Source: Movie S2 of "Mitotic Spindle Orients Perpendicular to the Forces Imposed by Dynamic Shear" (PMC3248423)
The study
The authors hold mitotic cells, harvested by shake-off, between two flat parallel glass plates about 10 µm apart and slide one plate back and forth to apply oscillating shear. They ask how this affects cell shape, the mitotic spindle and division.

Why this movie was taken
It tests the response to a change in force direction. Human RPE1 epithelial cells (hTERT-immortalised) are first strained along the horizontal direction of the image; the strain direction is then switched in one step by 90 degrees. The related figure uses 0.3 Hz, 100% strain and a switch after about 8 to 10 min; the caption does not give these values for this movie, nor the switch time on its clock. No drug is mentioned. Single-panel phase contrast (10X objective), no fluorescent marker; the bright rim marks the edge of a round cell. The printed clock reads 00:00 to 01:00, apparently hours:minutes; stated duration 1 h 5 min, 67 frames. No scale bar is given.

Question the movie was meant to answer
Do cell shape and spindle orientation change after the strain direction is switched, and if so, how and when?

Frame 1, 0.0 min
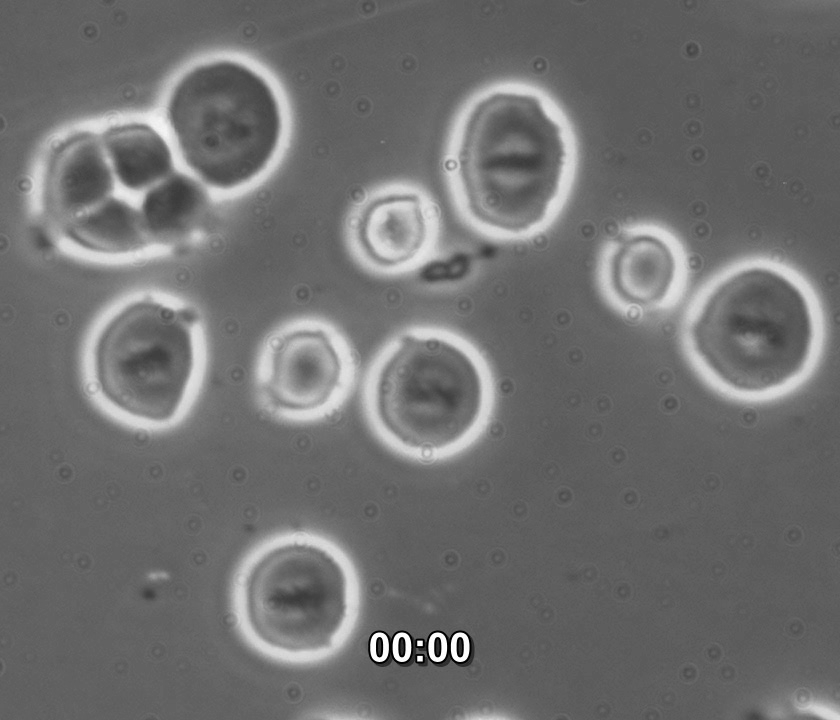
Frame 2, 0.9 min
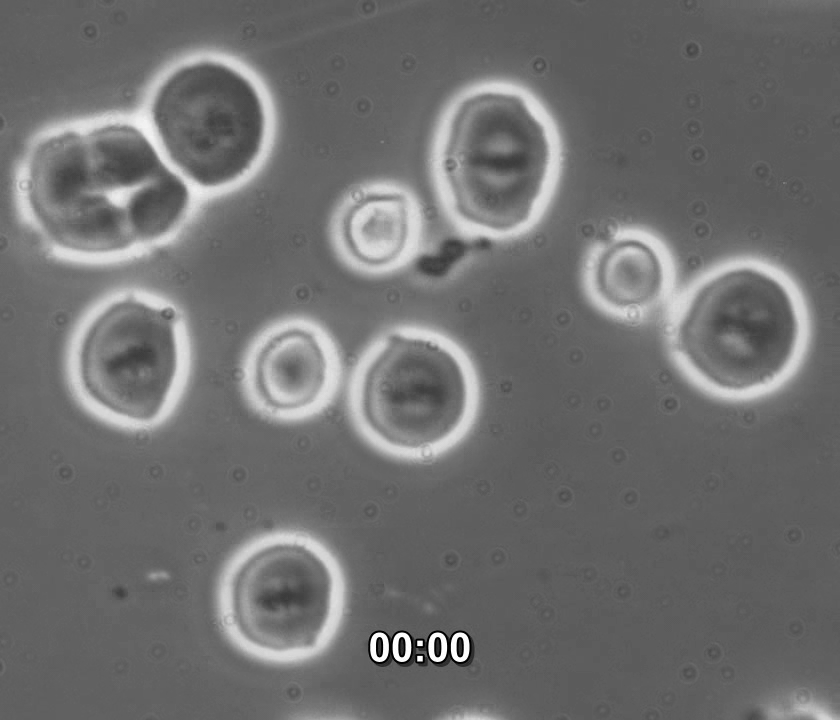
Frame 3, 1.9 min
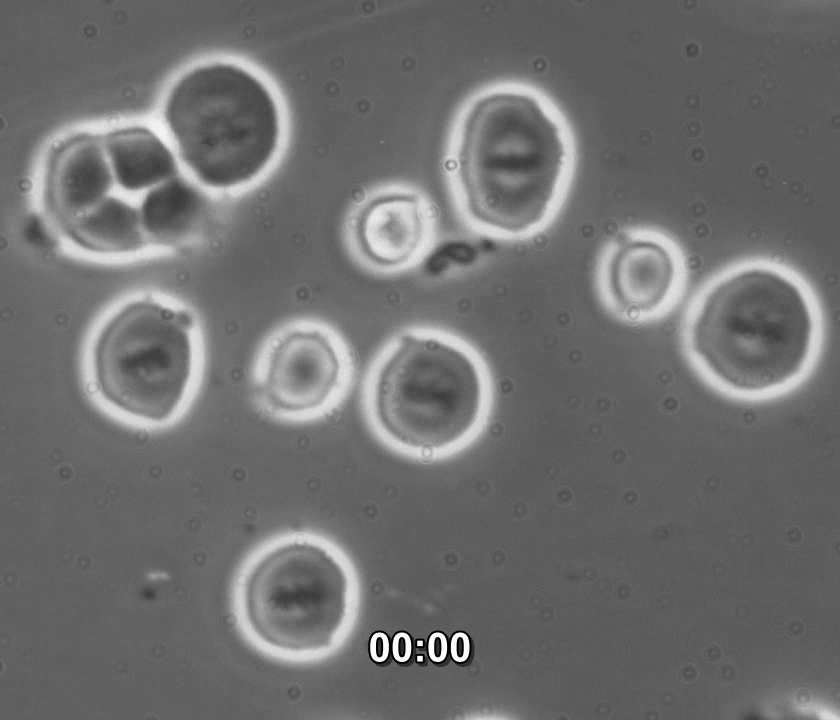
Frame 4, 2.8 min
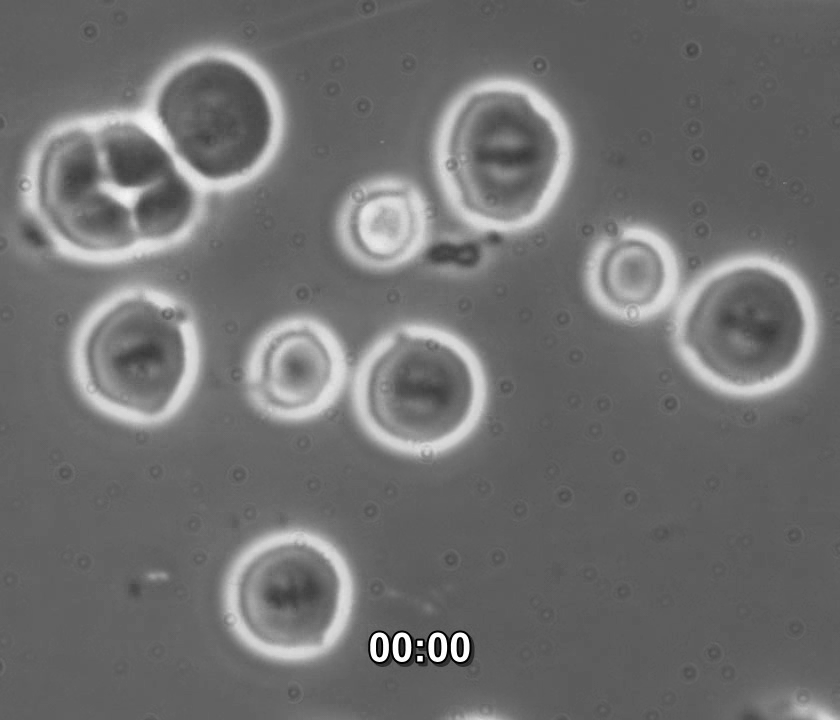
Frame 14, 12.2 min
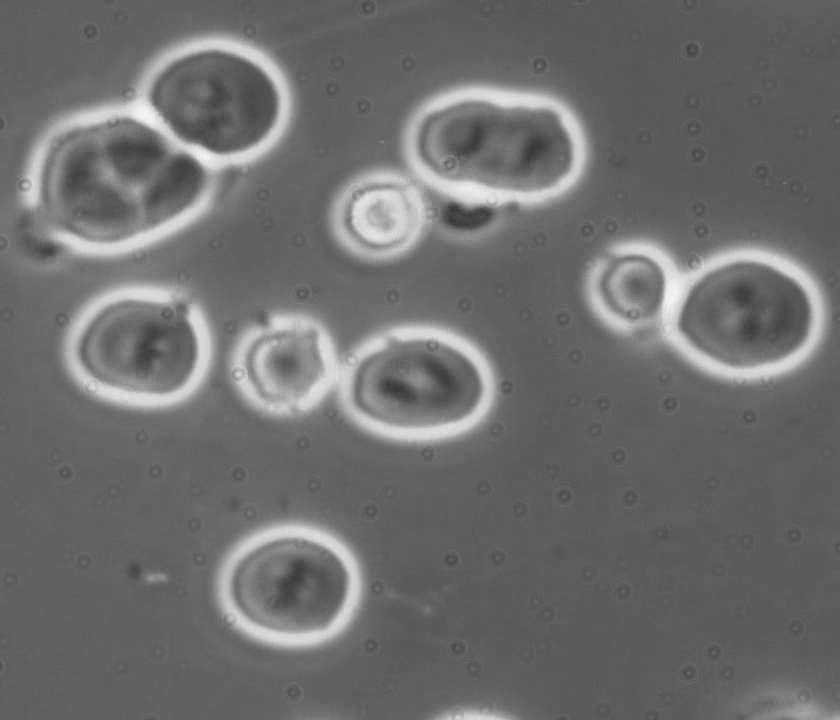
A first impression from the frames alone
Round cells travel only about half as far as a moving speck, as if rolling or shearing between the plates. Seen: the bright dash keeps its place all movie, so it probably marks the stationary glass. The dark speck oscillates along the strain, first on one axis and then on the other, so it probably marks the moving plate. By eye from the contact sheets, the leftmost cell moves about half as far as the speck, both before the switch (frames 1 to 3) and after it (frames 14 to 15 and 32 to 33). Established: a body gripped without slip between a fixed and a moving plate has a centre that moves half the plate displacement. Inference: the cells touch both plates and rock, roll or shear each stroke; they are not carried on one plate as the notes assumed ('full plate stroke'). A spindle lying across the strain would then lie along the rolling axis, so its chromosome plate would stay edge-on while rocking. This gives a log-rolling mechanical alternative to pure cortical force sensing. It also undercuts the inference that the cluster grips the moving plate because it shares its neighbours' stroke.

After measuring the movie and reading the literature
Sheared dividing cells move half the plate stroke
Dividing cells held between a fixed and a sliding glass plate travel about half as far as the sliding plate, as expected for a body driven equally by both, but this does not show that they roll, and their outlines do not clearly lengthen within a stroke.

The mechanism cannot be settled here: no side view, surface beads or centrosome label exists. What follows separates what was counted from what is inferred.

Mitotic RPE1 cells are squeezed between a still and a sliding glass plate. The first reader noticed that they travel about half as far as a dark speck. That holds for 9 of 9 rounded objects in this movie: 0.476-0.510 for cells and 0.52 for the cluster after the switch, and 0.40-0.55 over the two steps before it. The speck marks the moving plate, since a second, distant one moves identically (0.998); two fainter dots could not be tracked alone. Background gives 0. In Movie S1, 4 of 4 cells move 0.52-0.56, slightly above half.

Two spreading objects show what the ratio reports. One small cell falls from 0.4 to 0 as it settles on the still plate. In the only cluster, the left edge becomes still, the right edge follows the moving plate (0.7-0.95) and the core lies between. So the reader's remark that half travel undercuts the cluster gripping the moving plate is not borne out, although the edge matches are moderate.

Half travel is implied by the authors' Fig. 1A, which draws a cell held by both plates. None of Figs 1-6 plots it. It cannot tell rolling from shearing from symmetric slip, as a free body at mid-gap also moves at half speed.

I then asked what cells do within a stroke. Uniform shear should lengthen the outline by about 5-6%. In 5 of 5 cells here and 4 of 4 in S1 the change was -1.9 to +1.5%, with an injected 5.5% recovered as 3.4-7.0%. Against a strict null, the top-left cell lengthens by 0.9±0.4% and several cells show small one-sided changes; changing the mask shifts results by 1-2%. The cluster does lean visibly.

Rolling should tilt and smear a chromosome plate facing the strain. Sharpness did not fall at the extremes in 5 of 5 cells, but the test is strong for only one suitably placed plate, S1 cell A, where 14 px of smear would clearly show and 7 px barely. Rolling is disfavoured, not excluded, and 'log-rolling' as the cause of spindle alignment is untested. In the paper, ROCK inhibition stops both elongation and spindle rotation, but no movie shows whether such cells still move at half stroke.

Conclusion: a real, ordinary consequence of the chamber. The possible by-product, that the cell body strains less than the nominal 100%, needs a side view.

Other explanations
1) Uniform shear of the whole cell, as drawn in Fig. 1A (about 30%). For: half travel; the cluster leans between its two sets of edges. Against: a sheared ellipsoid should lengthen by about 5-6% (my geometry); 9 of 9 cells measured -1.9 to +1.5%.
2) Rigid rolling without slip (about 20%). For: half travel, constant outline. Against: a chromosome plate facing the strain should tilt and smear; none is evident in S1 cell A, where a 14 px smear would clearly show (-0.53±0.03) and 7 px only marginally (-0.08±0.04). This is really one clear cell: in S1 cell C the plate lies edge-on to the rolling axis, and the main-movie low cell is too noisy (14 px gives -0.14±0.11; 28 px in the full series gives only -0.08±0.07). So rolling is disfavoured, not excluded. Drug data: ROCK inhibition stops elongation and spindle rotation (paper), but whether those cells still move at half stroke was not tested.
3) Cortex tank-treading around a fairly still interior: not excluded; a form of the best explanation.
4) Speck not on the moving plate (under 3%): a second distant speck moves identically.
5) Drift or tracking artefact (under 2%): background and the spread cell give 0.
6) 'Cluster only shares its neighbours' stroke': contradicted for 1 of 1 cluster, whose right edge follows the moving plate and left edge the fixed one, with moderate match quality.

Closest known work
PMC3248423 (source, opened, read in full): nearest known result; same cells, same plates, and Fig. 1A already implies half travel. Left as new: the measured ratio and the lack of clear lengthening within a stroke. PMC4169662 (review, opened at passages on shear): cites the source for spindle alignment across shear; nothing on motion within a stroke in those passages. Not opened, title and abstract opening only: PMC11194556 (whole-cell rotation driven by the cytokinetic ring in worm embryos) and PMC4148660 (confined mitotic cells, compression not shear). The Cell Monolayer Rheology method paper (source ref 18) did not appear in my searches and is unchecked; it may already describe this motion.

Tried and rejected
First speck track wrong in frames 4-5; redone. Dash track contaminated by a cell in about frames 37-57. Chromosome-plate thickness failed its injected control and is not used. An outline script stopped on a singular fit; its two completed traces (low cell, before and after division) also showed no lengthening (-0.8±0.7 and -0.6±0.8 px). S1 cell D first gave -4.5±1.1% and -5.9% linear; masking out a nearby still particle gave -0.05±0.47% and -0.8±0.4%. The same masking moved cell A from -0.17±0.48 to -1.90±0.68% and C from 0.01±0.42 to -0.97±0.51%, and recovered only 3.4% and 4.2% of an injected 5.5%, so the method has an error near 1-2% beyond its fit error. My first draft said a 7 px smear would have been detected; in the main movie that is not so: the injected value is not below zero in 4 of 4 sets. S1 cell A sharpness also rises across the strain (+0.17±0.05), so the rise is not specific to the strain axis. S1 streaks at x 805 and 1035 did not track reliably. Frames 66-67 nearly repeat frame 65 and are excluded. Motion blur at mid-stroke may mask smear at 0.3 Hz; it should be ten times smaller in S1.

